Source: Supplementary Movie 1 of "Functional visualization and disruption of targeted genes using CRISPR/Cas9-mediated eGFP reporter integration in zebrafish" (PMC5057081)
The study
The authors use CRISPR/Cas9 to insert an eGFP reporter (hsp70 promoter plus eGFP) into chosen zebrafish genes, pax2a and the uncharacterized gene epdr1, and compare embryos with one or both copies carrying the insertion.

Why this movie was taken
It belongs to a behavioural test of the epdr1 line; this one is most likely the wild-type control. A single embryo at 2 days post-fertilization is mounted in 1.2% low melting point agarose under E3 medium, with head and tail freed. Touch is delivered to the head with a needle, probably the grey rod at the top of the frame. Single panel, stereo microscope with CCD camera, ordinary light, no fluorescent marker visible. Recorded at 12.5 frames per second; 63 frames, so about 5 s if no frames were dropped. No clock is printed. Scale bar 1 mm.

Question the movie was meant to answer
How, if at all, does the embryo behave when its head is touched?

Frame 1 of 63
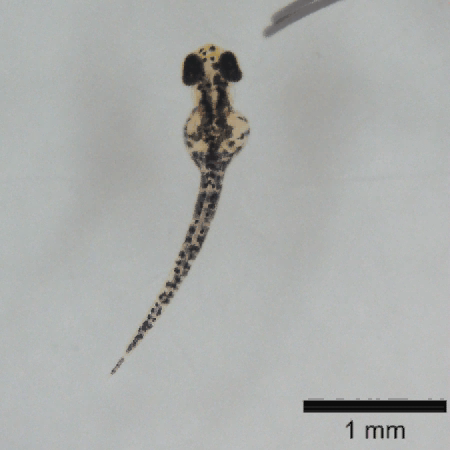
A touch-escape circuit is about to be tested in a 2-day zebrafish embryo, seen from its dorsal side. Melanin fills the retinal pigment epithelium of both eyes and the melanophores along the head, trunk and tail; the pale yolk, still the embryo's food supply, bulges on either side of the trunk. The circuit itself is unlabelled. In zebrafish of this age, trigeminal sensory neurons innervate the head skin and excite hindbrain reticulospinal cells, including the Mauthner neurons. Mauthner axons cross the midline and drive motor neurons on the opposite side of the spinal cord, so that trunk muscle there contracts and bends the body away from the touch, usually followed by alternating swimming bends. A touch to the head therefore tests skin sensation, hindbrain relay, motor output and muscle together, and this probable wild-type embryo would set the reference for epdr1 carriers. That first bend normally takes only some 10–20 ms, so frames 80 ms apart may miss it.

The embryo has apparently not been touched yet: the probable needle lies off the right side of its head, with a clear gap. Its tail already curves to its left, but one frame cannot separate a resting posture from active contraction.

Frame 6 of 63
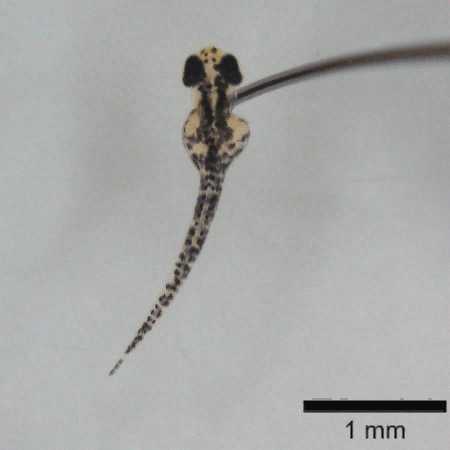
The embryo has not yet launched an escape, although the needle has reached the right side of its head just behind the eye, at about the level of the ear. The tip reaches the rear edge of the eye or the skin behind it in frames 3–4, and by frame 6 the head and yolk have been pushed backward by about 0.015 mm, so the needle is pressing rather than merely lying over the skin. In zebrafish, trigeminal endings cover this part of the head, with Rohon-Beard neurons taking over farther back. Either the stimulus is probably still below threshold, or the response is only about to begin. A complete escape with swimming usually outlasts several of these 80 ms frames, so it is unlikely to have been missed.

The tail holds the same leftward curve across all six frames, about 0.4 s. An escape bend would have relaxed or reversed by then, so this is probably the resting posture. If the right-side touch recruits the Mauthner pathway, left trunk muscle should contract first, deepening that curve.

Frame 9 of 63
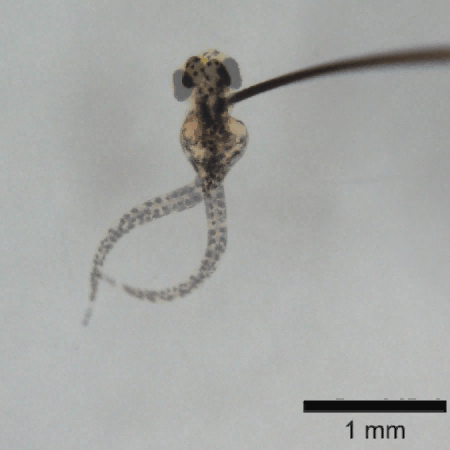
The touch circuit has now fired. The embryo keeps its resting curve through frame 7, then its tail flexes to its left in frame 8. By frame 9 the head has turned left too, by nearly 20°, so both freed ends bend away from the needle while the mounted yolk region moves much less. The needle could nudge the head, but not curl the tail, so left trunk muscle is probably contracting. This is the side predicted for a right-side touch driving crossed Mauthner or related reticulospinal output, although the movie cannot identify the neurons.

Each of these frames merges two moments. In frame 9, one posture has the leftward curve in the hind tail; the other bends sharply left near the yolk, with the hind tail curving back the opposite way. The bend therefore changes position along the body, as in an undulation, but the order is unresolved. Visible contact preceded movement by about 0.3 s, while the needle pushed the embryo back by some 0.02 mm. Growing pressure, or touch input adding up over that time, therefore probably brought the circuit to threshold; an immediate reflex to first contact is less likely.

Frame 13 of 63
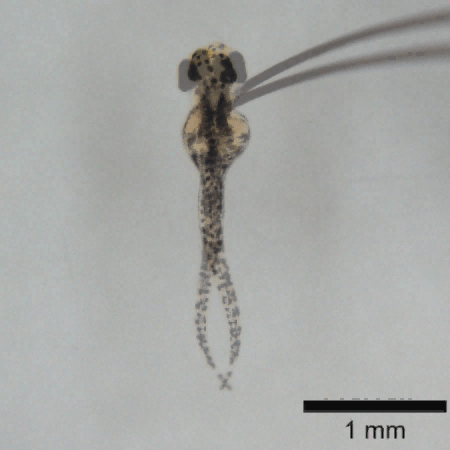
The embryo has moved from its first escape bend into swimming. The sharp left bend near the yolk carries over into frame 10 as the older of its two merged postures; in the newer one the hind tail curves right, and after that the tail tip is found on both sides of the midline. Because the sharp bend carries over, it must have followed the hind-tail curve, settling the order I left open. It was caught in a single sample, so it was brief. That is no evidence for a tail-to-head wave, since whole tail beats can pass between samples.

By frames 12 and 13 the front trunk stays nearly straight and the hind tail makes smaller, almost mirror-image bends. Muscle on the two sides is probably taking turns contracting. In zebrafish, spinal excitatory neurons sustain this rhythm while glycinergic neurons that cross the midline silence the opposite side. The smaller bends suggest the drive is weakening, but swimming persists about 0.4 s after onset. The needle stays against the head through frame 12 and shifts in frame 13, so continued touch could be prolonging it.

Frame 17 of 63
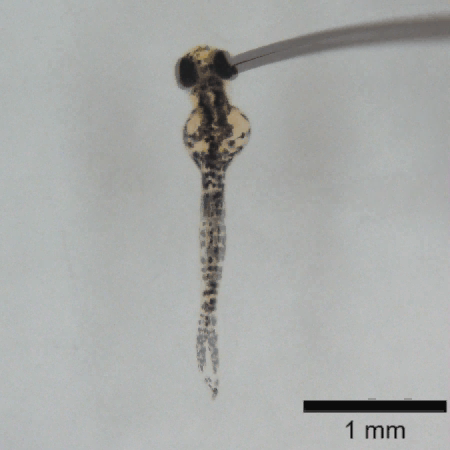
The spinal swimming rhythm keeps running through a brief break in touch, then quietens. The needle leaves the skin behind the right eye in the newer posture of frame 14, but by frame 15 its newer position already overlaps the right eye. The tail takes near-mirror-image bends to both sides throughout. That weakens my idea that continued touch prolongs swimming, but a gap of at most about 0.16 s is too short to show that the rhythm outlasts its trigger. I called the drive weakening too early: the hind-tail bends stay about as wide through frame 15, roughly halve in frame 16 and are almost gone in frame 17, roughly 0.7 s after onset. Beat frequency cannot be read at this sampling.

As the needle moves along the right eye region, the head shifts left through frames 16 and 17 and turns left by about 6°. Trigeminal endings serve this skin too, but no large new trunk bend accompanies the turn, so the needle is probably pushing the freed head. The circuit may still be less excitable after its first response, or this touch may be below threshold.

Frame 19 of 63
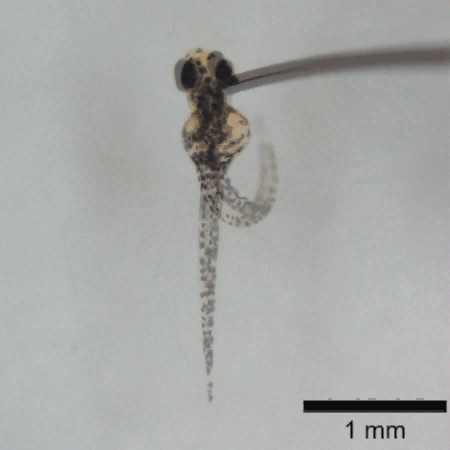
The touch circuit fires a second, much larger bend just as the first swimming episode dies away. In frame 18 the tail is almost straight and only its tip still flickers, so the spinal rhythm has nearly stopped about 0.8 s after onset. Meanwhile the needle shifts to the skin just behind the right eye. By frame 19, at least one posture folds the tail right until its tip points headward beside the yolk, and the head swings right by nearly 20° with it. The straight posture merged into the same frame probably came first, as it matches frame 18.

Trunk muscle on the right is probably contracting strongly, so the circuit was not deeply refractory, as I had suggested; the earlier touch was more likely too weak or poorly placed. The bend goes toward the needle, opposite to the crossed-Mauthner prediction. A brief leftward bend may have fallen between samples, making this the counterbend. Alternatively, pushing the head may have excited left-side sensory neurons, or another hindbrain pathway may have turned the body right.

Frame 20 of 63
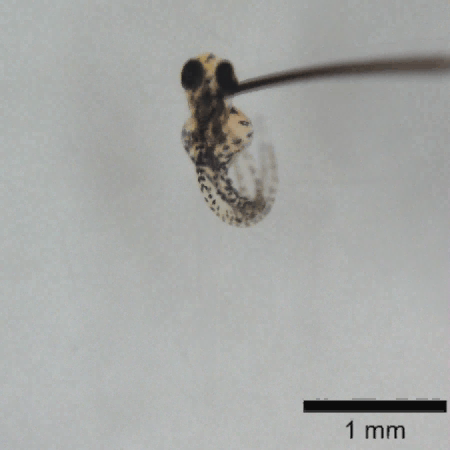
The embryo holds its rightward bend and deepens it, so right trunk muscle is probably still contracting. The straight posture is gone, confirming that it came before the fold. One of the two postures merged here repeats the fold from frame 19, so the other is probably later. In it, the bend behind the yolk is nearly unchanged while the hind tail has closed in toward the yolk.

The head stays turned right, some 10–15° beyond its resting angle and against the needle that still touches just behind the right eye. The needle cannot easily have pushed it that way, and springing back as pressure eases would stop near the resting angle. Muscle along the front of the body, or the torque of the tail bend, is therefore probably turning the head.

With similar folds in successive samples, a brief counterbend becomes less likely than one prolonged right-side contraction. Still, a fast return to the same side between samples would look alike, and a brief leftward start remains possible. No alternating bends have yet appeared in this second response.

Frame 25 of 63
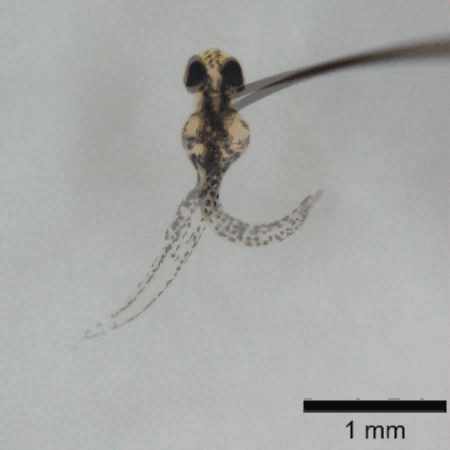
The second response is a slow right-side contraction that lets go in stages and then gives way to alternating bends. Each frame repeats one posture from the frame before, so the order is clear: the fold is tightest at frame 20, loosens in frame 21 and opens through frame 22. In frame 23 the hind tail curves left while the trunk behind the yolk still bends right. By frame 24 the whole tail has swung left, and in frame 25 it curls right again.

A right bend lasting about 0.3 s makes a fast Mauthner counterbend still less likely, although a brief leftward start remains possible. Sustained hindbrain drive probably held the right muscle active while crossed inhibition silenced the left.

The hind tail reversing first resembles struggling, in which zebrafish larvae make large, slow bends that travel tail to head, but elastic recoil or missed beats could look similar. The needle stays against the head through frame 24, so continued touch may be feeding the response.

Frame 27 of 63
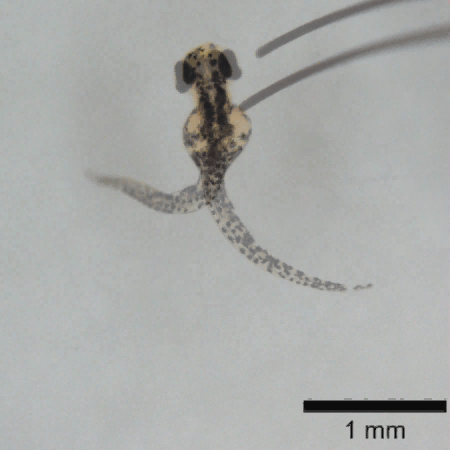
The second response has become large side-to-side bending. Tracing the carried-over postures, the tail curls right in frame 25, bends hard left in frame 26, and swings right again in frame 27, so muscle on the two sides is probably still taking turns contracting. The head turns left with the left bend and then partly returns, so both freed ends join in.

In that left bend, the trunk behind the yolk turns sharply left and the tail keeps turning the same way until it points slightly headward; only the hind tail flexes back, by about 20° against roughly 60° in the sharp bend of frames 9–10. This is closer to a one-sided C, as when left muscle contracts along much of the body at once. At this age both escapes and struggling use such whole-body bends [PMC6449084], so one sampled shape neither supports nor weakens the comparison with struggling.

The needle slides back to the front edge of the yolk by frame 26, so the left bend, away from the needle, may instead be a new escape response to that touch. In the newer posture of frame 27 the needle is clear of the skin, yet the tail bends right; whether the rhythm outlasts touch again needs later frames.

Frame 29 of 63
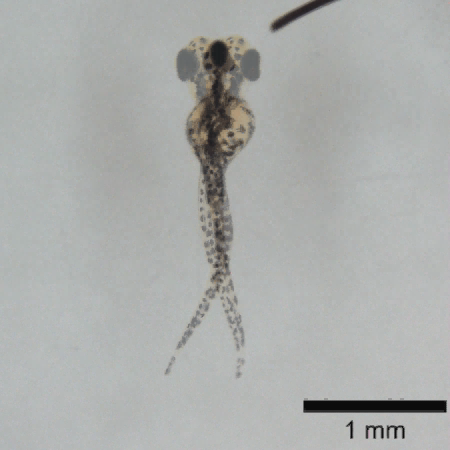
The second response has settled into smaller, swimming-like bends, and they continue without touch. Following the carried-over postures, the strong right bend of frame 27 opens in frame 28 into a nearly straight tail curving gently right, and in frame 29 the hind tail points left. The head swings right, then left, with the hind tail, while the trunk behind the yolk bows the opposite way. These near-mirror-image shapes suggest that muscle on the two sides takes turns contracting along much of the body, although recoil and drag could add to the head swing.

The needle is clear of the skin throughout; its apparent contact with the right eye in frame 28 comes from merging an earlier needle position with a later head position. The rhythm therefore outlasts contact by at least about 0.16 s, probably sustained by hindbrain and spinal excitatory neurons with crossed inhibition. Smaller bends may mean waning drive or just a change from escape-sized bends to swimming; the sampling cannot give beat frequency.

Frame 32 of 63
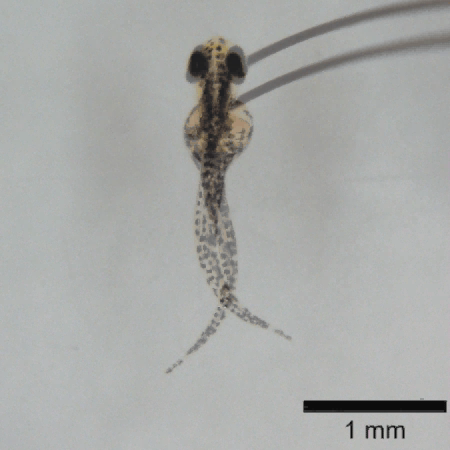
The embryo keeps swimming with little sign of running down, about 1 s after the second response began. Following the carried-over postures, the left hind-tail bend of frame 29 relaxes in frame 30 into a gentle right curve, while the head still points left. In frame 31 the hind tail bends widely right and the head swings right too; in frame 32 the hind tail is back on the left, nearly mirroring that bend. The wider bends argue against the waning drive I considered at frame 29. Alternating motor-neuron activity probably continues, though whole beats may be missed.

The needle stays clear through frame 30, extending the apparently touch-free rhythm to about 0.24 s. It reaches the right eye's edge as the bend widens in frame 31, then the front of the yolk in frame 32. Fresh sensory input may have boosted the rhythm, but the head also swung toward the needle. The frame 32 left bend lacks the sharp turn near the yolk seen in frames 9 and 26, so it looks more like continued swimming than a new escape.

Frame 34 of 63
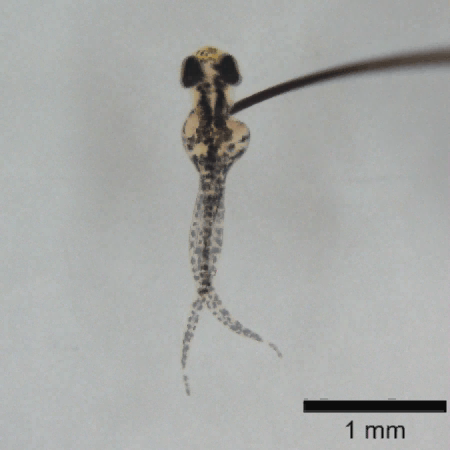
The spinal swimming rhythm runs on, now about 1.2 s into the second response. Following the carried-over postures, the left hind-tail bend of frame 32 relaxes in frame 33 into a gentle left lean whose tip already trails back to the right. In frame 34 the hind tail bends right again, slightly less than in frame 31. Left and right motor neurons are probably still alternating, with little loss of drive, though whole beats may fall between samples.

The needle now stays at the right side, where the head meets the yolk, probably near the border between trigeminal and Rohon-Beard skin. Contact over these frames brings no sharp bend near the yolk, which supports continued swimming over a new escape, although steady touch could be helping to sustain it. The head shifts backward by about 0.02 mm and appears to tilt, probably because the needle pushes it. It then turns right with the tail by only about 7°, against some 18° between frames 30 and 31 when the needle was off the head, so the needle may be partly bracing it.

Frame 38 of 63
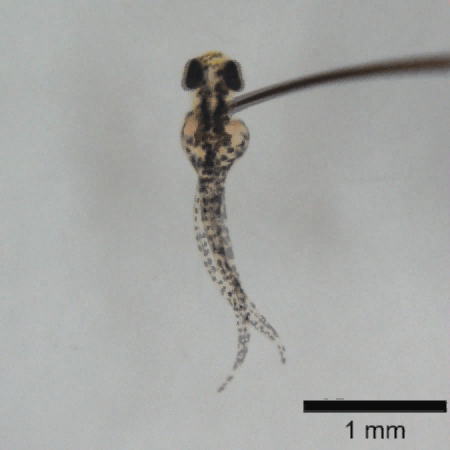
The swimming rhythm continues at nearly full strength, about 1.5 s into the second response, so the circuit is neither tiring nor shutting off. Following the carried-over postures, the hind tail goes from right in frame 34 to curling left while the trunk in front of it bows right in frame 35. The tail leans left in frame 36, returns in frame 37 to almost the frame 35 shape, and by frame 38 is right again, about as far as in frame 34.

The S-shapes fit a hind tail lagging the trunk, through delayed activation along the cord, drag, or both. A single slow head-to-tail wave should return through a mirror-image S, not the same one, so whole beats were probably missed.

The needle seems to stay where head meets yolk, so steady touch may be helping sustain the rhythm, though no fresh escape bend appears. The head swings left in frame 36 and back in frame 37, so the bracing I suggested can at most limit rightward movement.

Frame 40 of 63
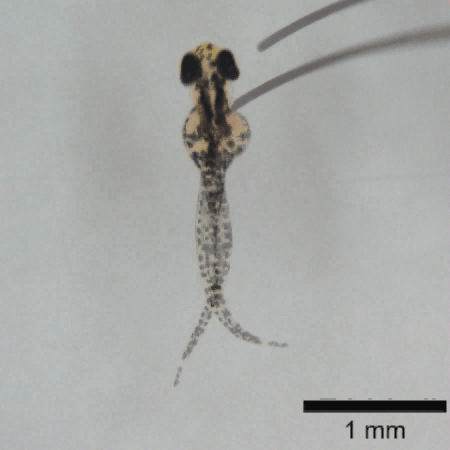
The embryo is still swimming, about 1.7 s into the second response, just as the touch that may have been helping to drive it is withdrawn. Following the carried-over postures, the right bend of frame 38 becomes a tighter rightward curl of the hind tail in frame 39, and by frame 40 the tail has swung to the left. Left-side muscle has probably taken over, as expected if the spinal network is still alternating. Two right bends in a row could be one bend travelling into the hind tail, or successive beats with the left one missed.

The head moves left and forward in frame 39, although the needle tip still seems to meet the head–yolk border. That undoes the backward shift I put down to pushing, so pressure is probably easing and the tissue springing back. In the newer posture of frame 40 the needle is well clear ahead of the right eye. Bending in the next frames will show whether the rhythm needs touch.

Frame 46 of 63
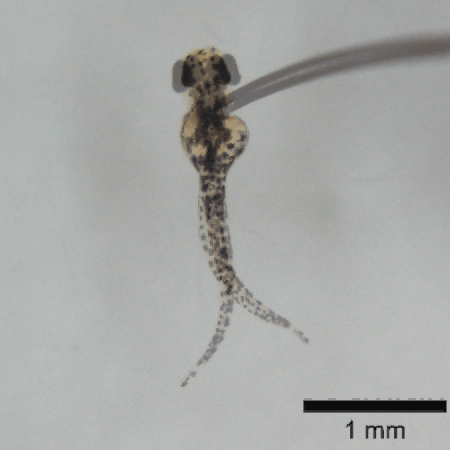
Swimming seems to falter when touch is withdrawn, then continues with narrower bends once touch returns. With the needle clear for about 0.1–0.2 s, the tail keeps nearly the same S-shape through frame 41, trunk bowed right and hind tail left, and opens only slightly in frame 42 as the needle meets the right eye. Spinal drive may have paused, making the rhythm partly dependent on touch here, but beats matching the frame interval would look equally still.

The needle reaches the head–yolk border by frame 43, as the hind tail swings right. Frames 44 and 45 then show near-mirror-image S-shapes, consistent with alternating muscle activity and a lagging tail tip.

In frame 46 the tail bends widely right again, about 2.2 s into the second response, while the head shifts left and backward, probably pushed by the needle. Stronger pressure may have boosted right-side drive, as perhaps in frame 19, but this shallower bend also fits continued swimming.

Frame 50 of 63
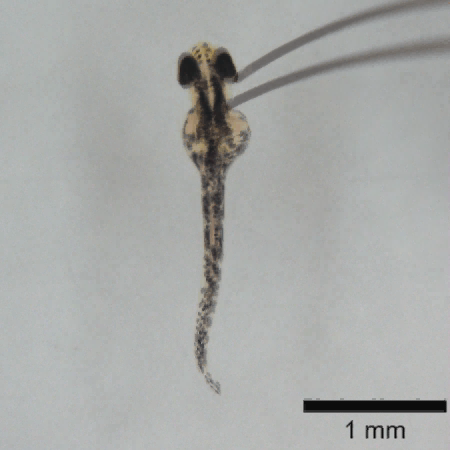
The swimming rhythm seems to run down about 2.5 s into the second response, and it does so while the needle is still against the head–yolk border. Following the carried-over postures, the wide right bend of frame 46 opens in frame 47 into an almost straight tail with only its tip trailing right. The hind tail then makes a modest left bend in frame 48, and by frame 49 the tail is nearly straight again with its tip to the right, much as it looked at the end of the first episode.

Left and right muscle probably still alternate, but weakly. Fading spinal drive or adapting touch neurons could explain this, so steady contact cannot keep the bends large. Because the decline precedes needle withdrawal, it weakens the touch dependence I proposed at frames 41–42.

In frame 50 the merged tail postures nearly coincide in a shallow S, suggesting a pause, although beats matching the sampling could look alike. The head, pushed left in frames 46–47, straightens mainly in frame 48 with the needle still in place, so pressure may already be easing. It springs forward by about 0.03 mm in frame 50 as the needle shifts to the right eye's edge, probably passively. No new escape bend is visible yet.

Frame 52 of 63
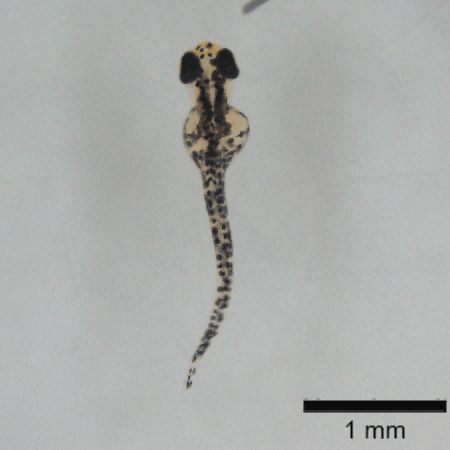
The swimming rhythm makes one more modest bend and then probably stops, about 2.6 s into the second response. In frame 51 the shallow S of frame 50 gives way to a new posture, with the trunk behind the yolk bowed right, the hind tail leaning left and the tip swung from right to left. The pause I suggested at frame 50 was therefore not yet the end. The needle, at the right eye's edge in frame 50, belongs to only one of the two postures merged in frame 51, so it has already gone from the newer one. The last bend and the withdrawal fall within the same 80 ms step, so release could have evoked or simply coincided with it.

By frame 52 the needle is still far clear of the head, and the tail keeps that shape, so it held still across at least two untouched samples. Motor neurons have probably fallen quiet, although weak steady tone or a beat matching the frame interval could mimic stillness. The hind tail leans left as it did before the first touch. The head barely shifts, probably recoiling as pressure ends. The following untouched frames will test whether the circuit has shut off.

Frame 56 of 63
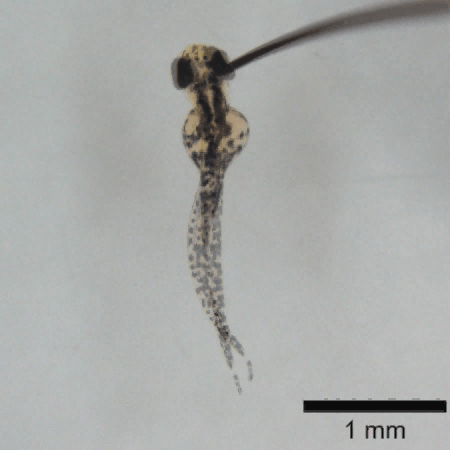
The swimming circuit probably did fall silent, and renewed touch then seems to restart it gently. The tail holds its shape almost unchanged through frame 53, about 0.2 s in all and mostly free of touch, which makes a beat matching the frame interval less likely. In frame 53 the needle reaches the front edge of the right eye, and by frame 54 the hind tail starts moving right with its tip trailing left. Trigeminal endings are the likely trigger, though a spontaneous restart is possible.

By frame 55 the tail has passed into a near-mirror-image S, front part bowed left and hind tail right, so left and right muscle are probably alternating again. That bend opens towards straight in frame 56. No sharp bend like that of frames 9–10 appears, suggesting modest spinal swimming drive, although a brief escape bend could be missed. The head shifts left and backward as the needle slides along the eye, probably pushed rather than turned by muscle.

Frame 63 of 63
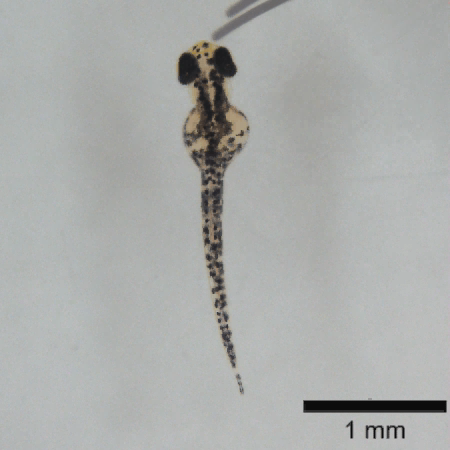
The swimming circuit falls silent again after a third response of only about 0.2–0.3 s. One posture merged into frame 56 already matches the gentle rightward tail curve that then stays almost unchanged through frame 63, about 0.5 s, making beats matched to the sampling unlikely. Trunk muscle has probably relaxed, although weak steady right-side tone could look the same. This stillness comes with a right curve and the one before the first touch with a left curve, so the side of the curve does not mark rest.

The needle stays at the rear edge of the right eye through frame 59 without reviving the rhythm, so touch neurons may have adapted, the circuit may be less excitable, or pressure may be too low. The head, held turned left until then, straightens only partly as the needle leaves while the tail stays still, supporting passive recoil. The needle is near the snout in frame 63, without clear contact.

This probable wild-type embryo therefore responds to head touch with bends and swimming, but not to every contact.

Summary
In zebrafish of this age, trigeminal neurons in the head skin excite hindbrain neurons, which drive spinal motor circuits; crossed inhibition lets left and right muscle take turns. None of these cells is labelled here. The embryo stays still at first, even while the needle presses the right side of its head and pushes it back about 0.02 mm (roughly 0.24–0.5 s). At about 0.56 s the tail flexes left, away from the needle, and by 0.64 s the bend includes the head. Side-to-side bends follow and fade to a tail-tip flicker by 1.36 s. A second response begins at about 1.44 s with a large bend of tail and head toward the needle, held for about 0.3 s. It gives way to alternating bends that last, perhaps with pauses, until about 4.0 s, during repeated contacts. After a brief stillness, a third, gentle response runs from about 4.2 to 4.4 s. The tail then holds a shallow right curve until the end (4.96 s), so the motor circuit has probably fallen silent.

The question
The movie answers partly. This embryo bends strongly and then makes swimming-like bends when its head is touched: frames 8–10 show the first response, frames 19–27 the larger second one, and frames 28–29 bending while the needle is clear. Stillness before the first response (frames 1–7) and at the end (frames 56–63) supports touch as the trigger, though about 0.3 s of pressing came before the first bend. Not every contact works: the needle stays at the right eye through frame 59 without restarting movement. Contact force is unknown, touches overlap with ongoing bending, and 80 ms sampling with merged postures hides latency, beat frequency and possibly first bends. The supplement lists Movie 1 as wild type, and file order points to this file. The single heterozygous and homozygous embryos in the companion movies also first bend away from the needle, but one embryo per genotype cannot show whether epdr1 carriers differ.

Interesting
1. The second response bends toward the needle and holds (frames 19–22). Right muscle may have received prolonged hindbrain drive, as in struggling, which gradual pressure on the head can evoke in larvae [PMC6449084], or a fast leftward start was missed. In the heterozygous companion movie a similar fold toward the needle follows a sampled bend away, so a missed start is realistic. I am confident of the direction, unsure of the cause. Filming at 500–1000 frames per second, with calcium imaging or ablation of Mauthner cells, could tell.

2. Bending outlasts contact in frames 28–30, but later seems to pause when the needle leaves (frames 41–42) and fades while it remains (frames 47–50); the last bend of that response, in frame 51, coincides with withdrawal. The rhythm may be self-sustaining yet adjusted by touch; confidence is moderate for persistence, low for adjustment. Timed, force-controlled touches with motor nerve recordings would test this.

3. Early and late contacts evoke little, perhaps because force is too low, touch neurons adapt or the circuit becomes less excitable. Early pressing built up before the embryo moved, which favours a force or duration threshold there. I am fairly sure of the variable response, not its cause. Repeating calibrated touches at varied intervals and sites while imaging trigeminal and reticulospinal calcium could separate these.

